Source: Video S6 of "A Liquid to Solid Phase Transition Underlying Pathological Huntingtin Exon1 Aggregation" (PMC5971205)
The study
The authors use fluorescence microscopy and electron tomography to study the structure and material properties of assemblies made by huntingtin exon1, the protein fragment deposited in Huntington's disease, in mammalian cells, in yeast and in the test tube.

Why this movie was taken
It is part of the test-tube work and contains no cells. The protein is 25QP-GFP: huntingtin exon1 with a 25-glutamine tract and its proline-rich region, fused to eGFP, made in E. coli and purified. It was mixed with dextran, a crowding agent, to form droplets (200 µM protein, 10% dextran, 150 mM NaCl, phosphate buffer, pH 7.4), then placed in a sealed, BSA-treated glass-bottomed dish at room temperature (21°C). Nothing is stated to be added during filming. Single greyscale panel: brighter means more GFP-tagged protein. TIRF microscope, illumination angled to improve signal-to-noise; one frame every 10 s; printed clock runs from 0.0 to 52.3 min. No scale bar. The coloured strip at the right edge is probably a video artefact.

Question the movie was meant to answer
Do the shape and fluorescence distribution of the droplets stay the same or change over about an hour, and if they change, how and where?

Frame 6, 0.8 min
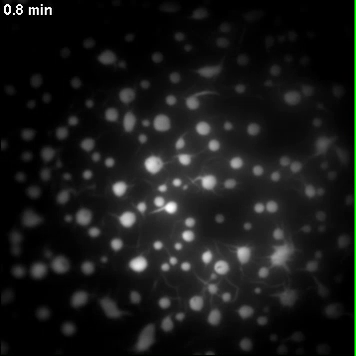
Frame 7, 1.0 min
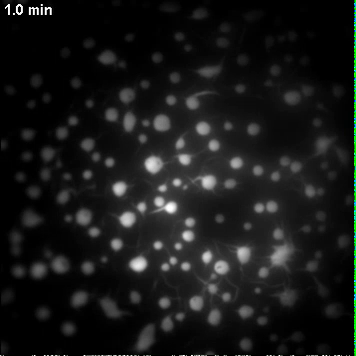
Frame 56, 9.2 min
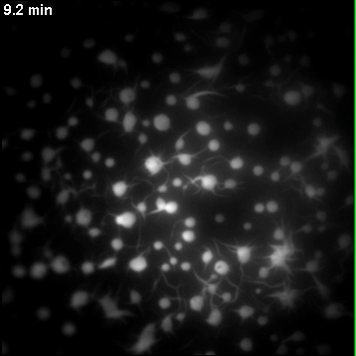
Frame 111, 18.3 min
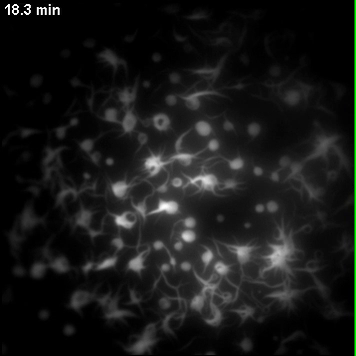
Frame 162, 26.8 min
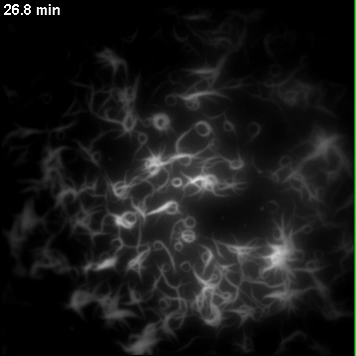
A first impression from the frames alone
Fibres seem to enter droplets tangentially and wind around their rims, leaving lassos and hooks. Seen: before emptying, several droplets touch a curved filament. When the liquid goes (about frames 126-162), the filament continues smoothly into a hoop or hook about the width of the former droplet, and these curves stay to the end. Established: liquid surface tension can bend and coil a slender elastic fibre within or around a drop if the drop is large enough relative to fibre stiffness. Inference: the hoops may be fibres bent by capillary force or guided along the interface as they grew. That they stay curved after the liquid leaves suggests bundling, adhesion to glass, or growth in a curved state.

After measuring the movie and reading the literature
Some huntingtin fibres run into droplet-rim hoops
As droplets of a huntingtin fragment empty, a few (4 of 21 clear rings by eye, only 1 with a cleanly smooth traced path) leave a hoop the size of the droplet that runs into an outside fibre, like a lasso; the outside fibres mostly brighten in place, but what bends them was not tested.

Droplets of 25QP-GFP turn from smooth liquid beads into a field of fibres, starbursts and rings. The first reader noticed that some rings look like lassos: hoops running smoothly into a curved fibre outside.

As a general statement this fails. Over 86 droplets, nearby fibres are no more tangential than around displaced centres. In 21 clear rings picked by eye, tangential tails are no commoner than around circles fitted to other curved fibres (58% against 56%).

A few cases do look right: 4 of 21 rings, namely a '9'-shaped hoop, a hook, a lasso and a ring meeting an arc. Only the '9' gives a cleanly smooth trace; the others have sharper kinks. The rim is brighter on the side where a tail would continue in 18 of 21 tails, but fitted pseudo-rings already give 70%, so this is suggestive only. Hoops match the old droplet's size in the selected rings. Their centres are darker than a full shell predicts in 17 of 21, yet a band of shell around the equator would look the same, and four rims have no gap. Drift and splicing are not the cause.

What bends them is untested. At 249 measurable fibre points around 19 rings, the median sideways shift between about 9 minutes and the end is 0.2 pixels, while contrast rises about two and a half times. That favours growth in place over sweeping. But the test under-reads shifts (1 pixel reads as 0.6), misses fibres not visible early or moved far, cannot see reeling along the axis, and gives 0.5-0.7 pixels at two of the four lassos. Direction also differs: one arc seems to arrive from a neighbour, while two tails are brightest near their droplet. 'Fibres enter droplets' is too general.

The source paper goes most of the way. It reports edge spikes, hollow centres and rim rings hidden by droplet light. Figure 7A is this movie's hook and barred ring, and 7D shows rings, hooks and C-shapes after hexanediol in another sample. It does not discuss continuity or bending; Figures S6 and S7 add nothing on hoops. Neither movie opened could test repetition.

Elsewhere, actin bends into peripheral rings inside condensates (PMC13039813; PMC11009352), and hnRNPA1 droplets form amyloid-positive rims before starbursts (PMC10533390). What remains is a small new instance of interface-guided growth, not established. Confocal or electron tomography of single hoops would decide between bundle, shell and overlap.

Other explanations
1. Capillary bending or winding (about 15%). For: hoop size equals droplet size; medians of 0.5-0.7 px at 56 and 80 leave room for small motion. Against: median shift 0.2 px over 19 rings. Axial reeling and bending before frame 1 are not excluded, so this is not ruled out. 2. Rim crust or shell band with separate spikes attached (about 25%). For: no tangential excess, gap-free rims in 59, 87, 103, 104; an equatorial band looks like a hoop. Against: '9' and hook shapes, gaps in 14 of 21, 18 of 21 continuation side. 3. Chance overlap of curved fibres with rings at different heights (about 10%). For: pseudo-rings give 70% continuation, kinks in 3 of 4 traces. Against: isolated 56. 4. Drift, scaling or splice artefact: rejected.

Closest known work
PMC5971205 (source, opened) is nearest: same system, rim rings and spikes, hooks pictured; left as new is only that some hoops appear continuous with an outside fibre. PMC13039813 (opened, passages): actin in VASP and mini-Lpd condensates bends round the periphery into rings; same geometry, different added polymer. PMC11009352 (opened, passages): actin shells v rings by kinetic trapping. PMC10533390 (opened, passages): hnRNPA1 condensates form a ThT-positive rim, then starbursts; same interface-first order, no lassos in the passages. PMC10825056 (opened, passages): Httex1(Q25)-RFP droplets give fibrous outgrowths; no hoops in the passages. PMC13308056 (not opened, abstract opening only): capillary bundling of microtubules.

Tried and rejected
First ring detector gave many false rings (70); replaced by 21 rings picked by eye, a selection. Global tangency test negative and not shown able to detect a minority of lassos. Tail estimator on synthetic tails recovers 45 degrees and above, reads 30 degrees low. First continuation count 29 of 37 (p = 0.0008) included passing fibres and non-independent tails; replaced by 18 of 21 with two nulls. Path kymographs dominated by droplet light. First motion test had several badly centred segments (80, 109, 43), replaced by 249 auto-centred points with a shift control. Minimum droplet size for coiling not tested; pixel size not verified.

